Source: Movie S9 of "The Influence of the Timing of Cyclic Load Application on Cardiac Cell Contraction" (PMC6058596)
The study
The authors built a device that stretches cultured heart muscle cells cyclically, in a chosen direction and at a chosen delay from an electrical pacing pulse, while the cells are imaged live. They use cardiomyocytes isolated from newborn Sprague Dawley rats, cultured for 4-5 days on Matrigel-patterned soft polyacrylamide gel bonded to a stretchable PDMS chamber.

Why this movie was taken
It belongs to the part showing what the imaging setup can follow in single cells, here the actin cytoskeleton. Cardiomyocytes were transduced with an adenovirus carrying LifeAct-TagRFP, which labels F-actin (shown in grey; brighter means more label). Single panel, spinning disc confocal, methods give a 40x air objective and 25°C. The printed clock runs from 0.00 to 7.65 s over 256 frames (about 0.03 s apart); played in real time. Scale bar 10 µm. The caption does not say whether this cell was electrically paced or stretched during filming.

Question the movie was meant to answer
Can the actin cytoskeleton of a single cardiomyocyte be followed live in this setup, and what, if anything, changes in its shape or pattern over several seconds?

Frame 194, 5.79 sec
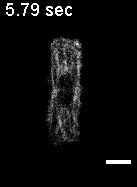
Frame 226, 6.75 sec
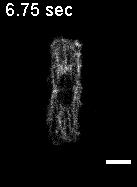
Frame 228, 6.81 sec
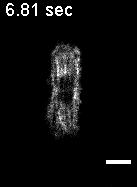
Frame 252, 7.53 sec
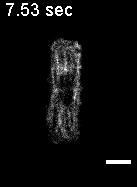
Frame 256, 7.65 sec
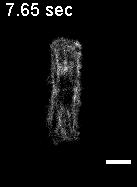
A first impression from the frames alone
The beat after the longest rest is prolonged and shows repeated small contractions, a possible pause-dependent afterdepolarisation or sarcomere oscillation. Seen: after a rest of about 2 s instead of 1.5 s, the partly shortened phase lasts about 0.4 s instead of 0.2-0.25 s. It contains two renewed shortenings, about 1.2 µm (minimum near 7.23 s) and 0.7 µm (near 7.41 s), about 0.18 s apart. Known: afterdepolarisations can be promoted by pauses, and cardiac sarcomeres can oscillate at intermediate activation (PMC7532212). Inference: either could produce a decaying series like this one. The first predicts voltage and calcium bumps; the second predicts length oscillation without them. The link to rest depends on a single beat.

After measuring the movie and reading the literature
A long heartbeat holds, then ripples before releasing
In one cultured rat heart cell all four filmed beats relax only part way and then hold; the one beat after the longest rest held longest and contained two small renewed shortenings, the second seen only in one half of the cell, but one such beat cannot show what causes it.

The cause could not be tested: this cell has no voltage, calcium or drug record, only one long rest, and no usable striation measurement. The movement itself holds up.

The cell, about 41.5 um long, shortens by 23%, relaxes to about 15% shortening, holds, and releases abruptly. The hold is present in 4 of 4 beats. Edges and registration agree, with registration noise near 0.05 um. In beat 4 the hold lasts 0.51 s, against 0.34, 0.25 and 0.34 s before. It contains renewed shortenings of about 1.0 and 0.46 um, near 7.25 and 7.40 s. The preceding rest was 2.15 s instead of 1.6 s.

Two findings change its meaning. First, re-shortening is not special to beat 4: beat 1 has one of similar size before release, while beats 3 and 2 show only gradual or slight ones. Beat 4 goes on for one more cycle. Second, the ripples are uneven. In beat 4 the lower half re-shortens twice by 0.055 and 0.038; the upper half joins the first weakly, near its noise, and the second not at all (a separate fit, a check, agrees). In beat 1, however, the late re-shortening is mainly in the upper half, so there is no fixed site. The one-sided second event rests on 1 beat.

No repeat was found in 5 opened movies, of which 3 have usable beats. Length was measured only in S7; S1 and S8 were judged by bead decorrelation, which could miss small ripples. These are other cells, paced near 1 Hz, without LifeAct.

I infer prolonged intermediate activation with uneven regional shortening (about 0.40). Early afterdepolarisation (about 0.30) remains a serious rival: the larger first event involves both halves, and one half may simply respond more strongly. Local calcium release cannot be separated from a mechanical origin. The nearest paper, PMC7687892, reports about 7 Hz sarcomere oscillations in this cell type at 38-42 C, whereas this dish was at 25 C.

The link to rest is not established: rests of 1.61 and 1.59 s gave holds of 0.25 and 0.34 s, and time in the recording, light or LifeAct could contribute.

The authors show only a snapshot (Figure S5) and a one-line legend; Figure 4 plots single-humped beats. This is a real single-cell example of a known kind. Calcium and length recorded together over many spontaneous intervals would decide it.

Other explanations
(1) Early afterdepolarisations, pause-dependent or not: about 0.30. For: long hold, re-shortening, abrupt release, longest after the longest rest, and a larger first event present in both halves. Against: the second event is absent in the upper half in the 1 beat that has it; unequal responsiveness of the halves could rescue this rival. Untested: no voltage or calcium.
(2) Fused closely coupled extra beats: about 0.12. For: in beats 1 and 4 release follows a re-shortening. Against: re-shortenings are 1-3% versus 23%, and slower (0.024 in about 0.2 s versus 0.23 in about 0.13 s).
(3) Pacing or the stretcher: about 0.05. Intervals of 2.05 and 2.69 s do not fit the near-1 s rhythm of S7/S1; stretch destroys focus in the other movies, and focus holds in beat 4. The caption does not state pacing.
(4) Tracking or focus artefact: about 0.05 for the first event, 0.1 for the second. Two trackers and left/right fits agree; slight out-of-plane motion of the lower end is not excluded.
(5) LifeAct or light damage: possible contributor to the long hold, untested. Strong Lifeact expression disrupted cardiac actin in zebrafish.

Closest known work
Nearest: PMC7687892 (opened): neonatal rat cardiomyocytes with about 7 Hz calcium-independent sarcomere oscillations riding on slow calcium cycles. Same cell type and similar period; differs in needing 38-42 C. What is left as new: a similar-period, one-sided ripple in a held beat at 25 C, in 1 beat of 1 cell.
PMC13574337 (opened): iPSC cardiomyocytes on soft gels; single sarcomeres oscillate at 3-4 Hz within contractions, but the average stays smooth.
PMC7532212 (opened; the reader's citation): oscillation at intermediate activation; its experiments use skinned psoas (skeletal) myofibrils and only review cardiac work.
PMC3428352 (opened): simulations and review of ultralong action potentials that lengthen with slow cycle length, with or without afterdepolarisations; voltage models, not cell length.
PMC3433449 (opened): early afterdepolarisations in spontaneously beating mutant iPSC cardiomyocytes; no matching length trace in the passages read.
PMC8576398 (opened): strong Lifeact-GFP disrupts cardiac actin in zebrafish.
PMC13542557 (abstract only): neighbouring-sarcomere switching during heat-induced oscillations.

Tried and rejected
Pause dependence as a rule: unproven (1 long rest; equal rests gave 0.25 and 0.34 s). Decaying series: not seen in the lower half. A ripple in every beat: rejected; clear in beats 1 and 4, gradual or slight in 3 and 2. A fixed ripple site: rejected, since beat 1 re-shortens mainly in the upper half. Apparent shortening at 2.70-2.94 s: not measurable, because signal and template match are lost and the cell is at full length at 2.97 s. Striation spacing: column peaks scatter 2.0-3.6 um, unusable. Upper/lower correlation in beat 4's hold was 0.08: it neither shows common drive nor alternation, and anticorrelation of adjacent short segments can arise from the shared node. First registration script crashed and was rerun.

